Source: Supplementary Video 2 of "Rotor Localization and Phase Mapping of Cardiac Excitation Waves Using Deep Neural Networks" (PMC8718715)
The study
The authors train convolutional neural networks to compute phase maps and phase singularities from short sequences of cardiac electrical wave images, using optical mapping of isolated rabbit and pig hearts in ventricular fibrillation and computer simulations.

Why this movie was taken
It shows the 10 images given to the network to predict one phase map, for each dataset. Panels, left to right: Rabbit, Pig, Simulation. Rabbit and pig: heart surface stained with the voltage-sensitive dye Di-4-ANEPPS, filmed at 500 fps (128×128 pixels), each pixel normalized in time, no spatio-temporal smoothing. Simulation: two-dimensional Aliev-Panfilov model of spiral wave chaos. Yellow is depolarized (excited), dark blue repolarized or refractory; pixels outside the mask are set to 0. Heart-shaped masks are also applied to the simulation. The printed t=1 to t=10 is an image number; experimental images are 12 ms apart, simulation spacing is not stated for this movie. Whether this rabbit recording had Cromakalim is not stated. No scale bar.

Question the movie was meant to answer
What do the input sequences look like in each dataset, and how do they compare in wave pattern, noise and change between images?

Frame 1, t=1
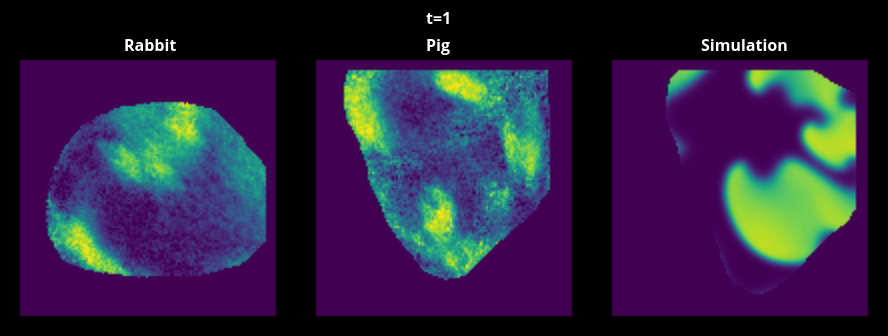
Ventricular muscle is an excitable sheet. Each myocyte fires an action potential, passes current to its neighbours through gap junctions, then stays refractory until it repolarizes. In normal rhythm one wave sweeps the ventricles and dies out. In fibrillation, waves break and re-enter tissue that has just recovered, often turning around phase singularities, where all stages of the cycle meet. Di-4-ANEPPS in the membranes reports this voltage cycle; the Aliev-Panfilov model reduces it to excitation plus slow recovery. The sequence probes whether ten successive voltage images hold enough information to recover phase.

All three are already in disorganized activity, with excited and recovered tissue side by side. The rabbit surface has a few broad depolarized areas around a large quiet region, whereas the pig carries more, smaller patches, suggesting more fragmented waves. Both are grainy because pixels were not smoothed, and per-pixel normalization means brightness is not absolute voltage. The noise-free simulation shows a large excited region with a steep convex border, probably its front, and a softer, notched border, probably its repolarizing back. Rotors would pivot where front and back meet, but a single image cannot establish direction or rotation.

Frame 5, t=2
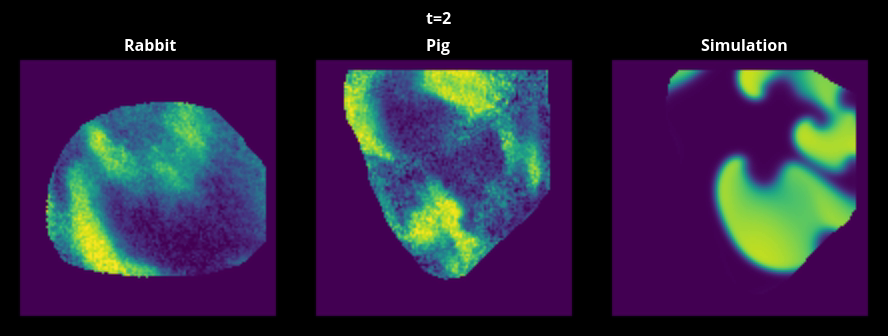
Excitation is spreading into recovered muscle while tissue behind it repolarizes, and a second image now gives the waves a direction. In the rabbit, the depolarized band at the lower left has widened inward and lengthened along the left flank within 12 ms, so the myocytes there were excitable again; the outer margin behind it is dimming. The upper patches mostly fade as those cells repolarize, but muscle to their left, recovered at t=1, now fires, and a weak signal spreads down from the upper right patch.

In the pig, the two patches near the apex have joined and the upper wave has grown, while the right-hand patch has shrunk to a strip. The left-flank wave has not grown: its inner edge repolarizes while its lower end creeps toward the apex. This could be lateral spread or breakthrough from deeper in the thick wall, which surface mapping cannot separate.

In the simulation, the convex border advances slightly and the notched border recedes, supporting the front-and-back reading. Its change per image is smaller than the rabbit's and close to the pig's once the grain is averaged out. No rotation is established yet.

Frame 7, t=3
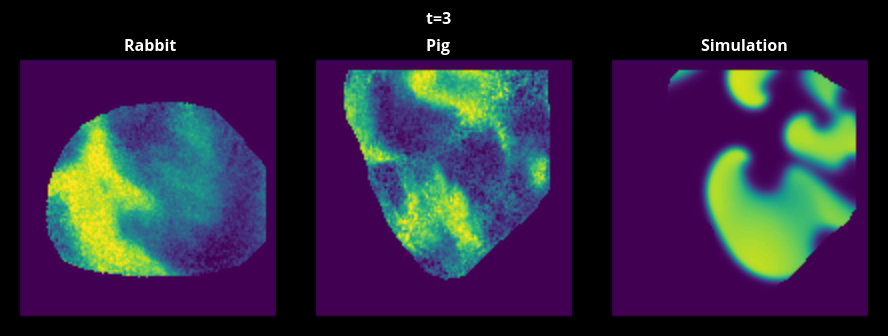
In the rabbit, two waves have run into each other and fused. The left-flank band spread inward while the upper-left wave travelled down toward it, and the recovered gap between them is now excited. Colliding waves normally cancel where they meet, because each has refractory tissue behind it, so the next spread should come from the free edges. Excitation has already reached the left margin, and a short tongue points into the centre. Beyond that tongue, muscle right of centre that was recovered at t=1 is depolarizing weakly, apparently below the fading upper right patch, so the tongue faces a second, low-amplitude wave or partly recovered cells. The upper patches themselves keep repolarizing.

In the pig, the apical wave is splitting into two limbs as its middle and the apex tip repolarize, while its upper edge pushes toward the base. The upper wave has moved downward, and the left-flank wave has thinned.

In the simulation, fronts advance modestly and the free ends curl more tightly, as expected of spiral tips, though no full turn is seen.

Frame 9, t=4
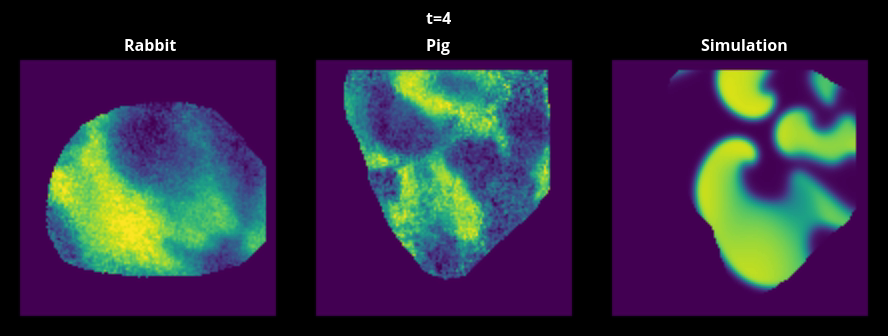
In the rabbit, excitation now runs across the lower centre. The fused wave has spread rightward and met the weakly depolarized area right of centre, which was already rising before the wave arrived. The sudden jump across the surface is therefore probably two waves joining rather than one front moving very fast. The most depolarized part is low in the centre, with a weaker extension toward the lower right margin, while the upper-left limb and lower-left edge repolarize behind it. The weak rightward signal could mean cells still mid-upstroke, incompletely recovered myocytes, or a wave partly below the surface; the dye signal, which averages over depth, cannot tell these apart.

In the pig, the upper wave slides toward the apex, with recovered muscle opening behind it. The two apical limbs are now distinct around a recovered apex, and the left-flank wave keeps fading.

In the simulation, excited ends grow into the shared recovered gap as repolarization deepens the bays behind them. The thin bridge to the upper-right wave has repolarized, leaving a shrinking remnant. The large wave's tip hooks further around its bay, consistent with re-entry but still far from a full turn.

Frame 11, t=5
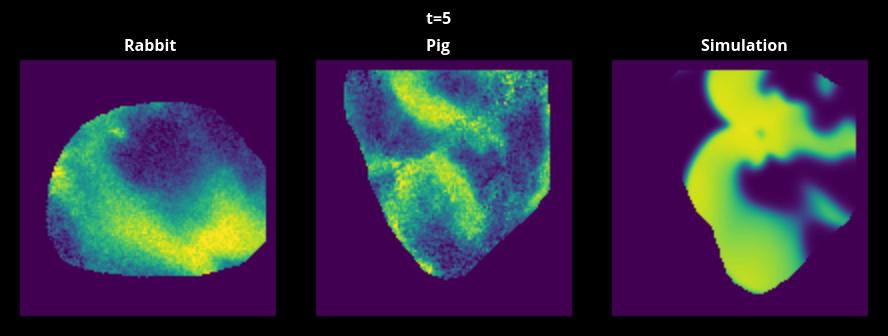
In the rabbit, the wave has swept to the lower right margin, where the weakly depolarized cells of the last image are now strongly excited. This favours the mid-upstroke reading there; muscle higher on the right never became strong and may be incompletely recovered. Excitation has passed from the left flank through the lower centre to the right, around quiet muscle in the upper centre, on a counterclockwise path. At the opposite end, the still-depolarized upper-left limb is hooking over the top of the quiet muscle, where a small spot has begun to fire. Two ends turning in opposite senses suggest a pair of pivots, though neither has closed.

In the pig, the two apical limbs now meet in an arch whose basal edge approaches the descending upper wave, leaving a narrow, less excited gap. Small excited areas at the lower left edge and right margin could be breakthrough or waves entering from outside the view.

In the simulation, three waves have collided and fused, so its change now exceeds that of either heart. A small dim island inside is probably the last tissue still depolarizing. The collision cancelled the facing fronts but not the tips: four pivots, alternating in sense, sit in the fused wave's notches almost where the separate waves' tips were. Below, the recovered bay widens as the bridge to the right remnant repolarizes.

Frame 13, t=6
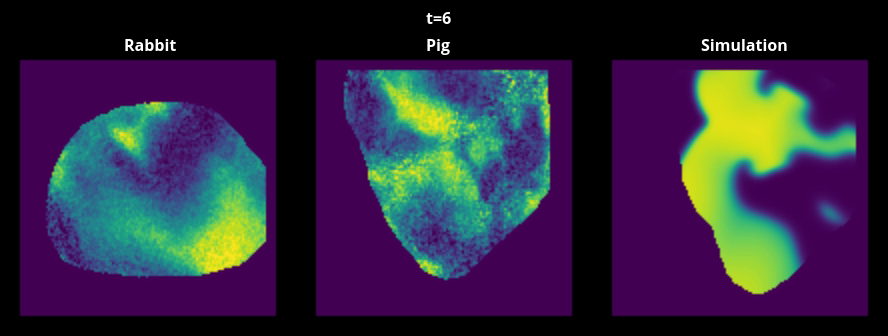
In the rabbit, muscle that had been quiet is starting to fire again. The small spot at the upper left of the recovered zone has grown into an excited patch, with another at the upper margin. One image ago this spot adjoined the still-depolarized upper-left limb of the older wave, so that limb may have turned back into recovered muscle; breakthrough from below or entry from outside the view remains possible. The earlier wave is still strong at the lower right and extends up the right flank while the lower centre repolarizes, so the counterclockwise path continues but has not closed.

In the pig, the upper wave has nearly reached the arch, narrowing the gap between them. The arch's right limb is repolarizing, and a weak new area appears to the right of the gap. The excited spot at the apex grows, in muscle that had recovered by t=4.

In the simulation, the dim island has filled in, supporting the late-depolarization reading. The ragged edges of the fused wave have smoothed into two steep lobes, pushing into recovered tissue above and below the right-hand bridge. Each lobe runs between two pivots of opposite rotation, inherited from waves that were separate before the fusion. On the other side, a long front sweeps toward the left margin. The isolated remnants have almost fully repolarized without re-exciting their neighbours.

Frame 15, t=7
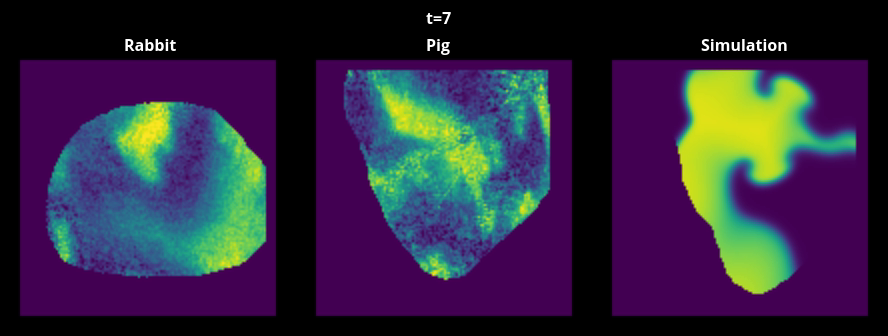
In the rabbit, the two new excited spots have fused into one strong wave with a blunt tip growing into the recovered centre, so the myocytes there are excitable again. It began beside the older wave's upper-left limb and has since moved over the top and toward the right, which fits a clockwise turn around the end of that limb; breakthrough could look the same. The older wave has travelled up the right flank to the upper right margin as the lower right fades, continuing its counterclockwise turn. A recovered strip separates the two waves. The lower left margin, deeply recovered one image ago, is also firing again.

In the pig, the upper wave has joined the arch, and excitation extends from the junction to the right and toward the apex. This is newly firing muscle just outside the right limb, while the limb itself keeps repolarizing, so the front has moved on sideways. The arch's left side fades.

In the simulation, both lobes grow and curl around deepening notches, supporting paired opposite pivots, while the bridge thins and the last remnant repolarizes. The separate left-hand front continues toward the margin.

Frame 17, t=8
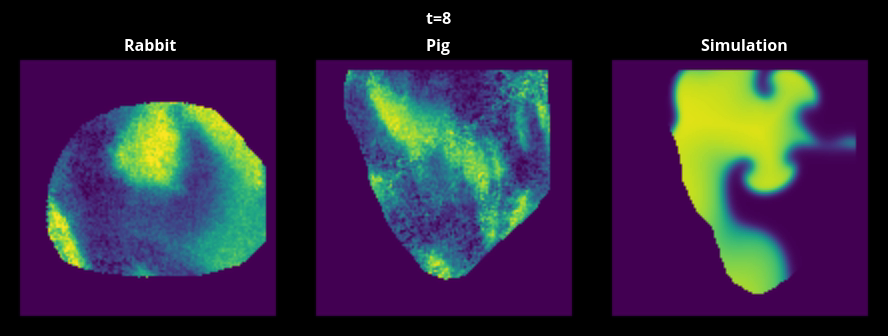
In the rabbit, two excitation fronts are closing on each other. The central wave has filled out sideways into a broad block but advanced only slightly toward the lower centre. The older wave now strongly excites the upper right margin as the lower right repolarizes. The recovered strip between them is narrowing and already partly depolarized at the upper edge, so a collision there is likely. The lower left margin has become a strong, sharp-edged band. That muscle was already excited, and past its peak, at t=1, giving a repeat interval of at least about 75 ms, though a recurring wave need not be a rotor.

In the pig, excitation now forms one slanting band from the upper left to the lower right, while the arch's left side repolarizes. The lower right marginal patch lengthens, and the band's upper end advances onto the left flank.

In the simulation, the right-hand bridge has almost fully repolarized. The lower lobe now curls at both ends, further supporting paired opposite pivots, but no full turn is seen.

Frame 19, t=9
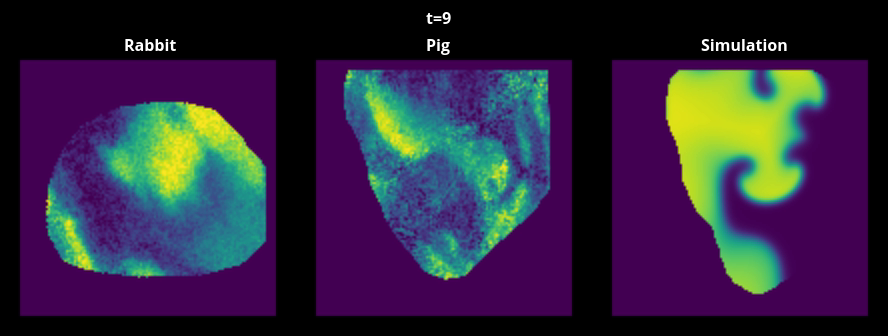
In the rabbit, the two fronts have met. The central wave and the right-flank wave now join near the upper margin, closing the upper end of the recovered strip, while muscle lower in the strip stays only weakly depolarized. Their free edges still have recovered muscle to invade: a pointed tip grows toward the lower centre and a dimmer spur pushes left, as cells at the wave's upper left repolarize. The lower right keeps repolarizing. On the left margin, excitation moves inward as the outer edge dims. A lower-margin patch, faint before, has grown; breakthrough and entry from outside the view remain possible.

In the pig, the slanting band is breaking up as its middle repolarizes, leaving a strong upper-left segment and a rounded right-hand patch. The marginal patch lengthens toward the apex, where excitation regrows inward.

In the simulation, the bridge is gone, leaving a scalloped edge between lobes. Both lobes keep curling, but no full turn is visible.

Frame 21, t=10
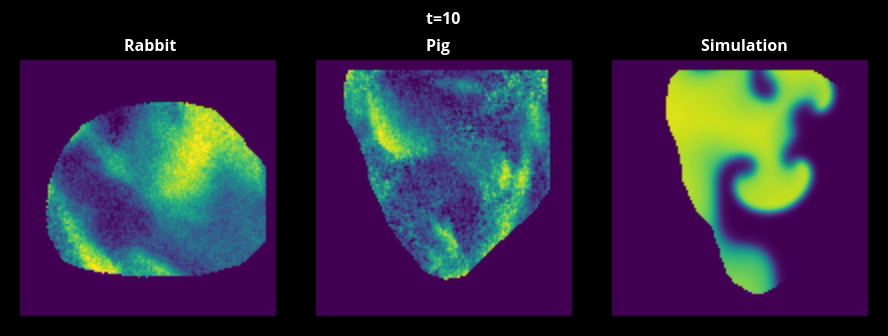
In the rabbit, the merged wave is moving down the former recovered strip, which now fires in its lower part too, while the right margin and the central wave's left side repolarize. Muscle just right of centre, first excited around t=3, is depolarizing again. Around that side, excitation has therefore passed below, up the right flank, across the upper margin and back down in about 77 ms: one counterclockwise turn, although the central wave helped fill the last stretch. The left spur now reaches the upper-left margin as a weak band, nearly completing a clockwise turn there. Two opposite turns sharing a central path resemble figure-of-eight re-entry. The pointed tip has blunted into a weak, diffuse edge, so spread toward the lower centre is slow, probably because muscle there is incompletely recovered. The lower-left wave presses inward beside the growing lower-margin patch.

In the pig, the upper-left wave thins behind but advances onto left-flank muscle that was excited at t=1. Beside the fading right-hand patch, recovered muscle fires and links it with the marginal wave, and apical excitation grows inward.

In the simulation, both lobes curl further, their pivots having turned roughly 240–300°, with no full turn and no re-excited tissue. The hearts' 108 ms thus spans about one cycle, too little to show that a rotor persists.

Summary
Cardiac muscle conducts because each depolarized myocyte excites its recovered neighbours and then stays refractory. In fibrillation, recovery is patchy, so waves turn, collide, break and re-enter. In the rabbit, a left-flank wave fused with an upper-left wave by t=3, joined weak activity right of centre at t=4 and reached the lower right at t=5. It climbed the right flank by t=7, while new excitation grew from the upper-left end of the older wave (t=5–7). These two met at t=9–10 and moved back down the centre, completing about one counterclockwise turn on the right and nearly one clockwise turn at the upper left. In the pig, smaller waves joined, split and faded: apical limbs formed at t=3–5, a slanting band at t=7–8, and separate pieces by t=9–10, with only partial turns. In the simulation, smooth waves fused at t=5, but four pivots survived the collision; the lobes between them then curled through roughly 240–300°, short of a full turn.

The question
The movie answers this clearly for appearance, but only partly for comparison. The rabbit has a few broad waves (t=3, t=8); the pig has more, smaller patches (t=3, t=8, t=10). The pig is the grainier heart, by about 1.6 times, and the rabbit has the most diffuse edges, whereas the simulation is noise-free with steep fronts (all frames). With grain averaged out, mean change between images is 12–19% of the normalized range in the rabbit, 9–12% in the pig and 8–18% in the simulation, which peaks at the fusion (t=4–5). The simulation therefore changes less than the rabbit except at that fusion, and overlaps the pig. Speed cannot be compared, because simulation spacing and scale are unknown. One short sequence per dataset cannot show typical behaviour, and the panels show inputs, not prediction accuracy.

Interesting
First, the rabbit's excitation circles a point right of centre in about 77 ms (t=3–10), and the whole pattern most resembles t=1 at t=9. Other rabbit hearts fibrillate at about 9 Hz with Blebbistatin and 15 Hz without (PMC7264405), so this interval is plausible. With an opposite turn at the upper left, this resembles figure-of-eight re-entry. I am moderately sure of the turn, but not that it persists, because the central wave helped close it and only one cycle is shown. Longer recordings with phase-singularity tracking would test it.

Second, rabbit upper excitation at t=5–6 begins against the still-depolarized upper-left limb of the older wave. It could be that limb turning back into recovered muscle, transmural breakthrough or entry from beyond the view. My confidence is low to moderate; panoramic mapping with intramural electrodes would separate them.

Third, the simulation's fusion erased the facing fronts yet kept the four tips as pivots, now joined to different partners. Collision thus simplified the voltage picture without simplifying its phase organization. I am confident of this within the movie; whether the hearts behave likewise needs singularity tracking through collisions in longer recordings.

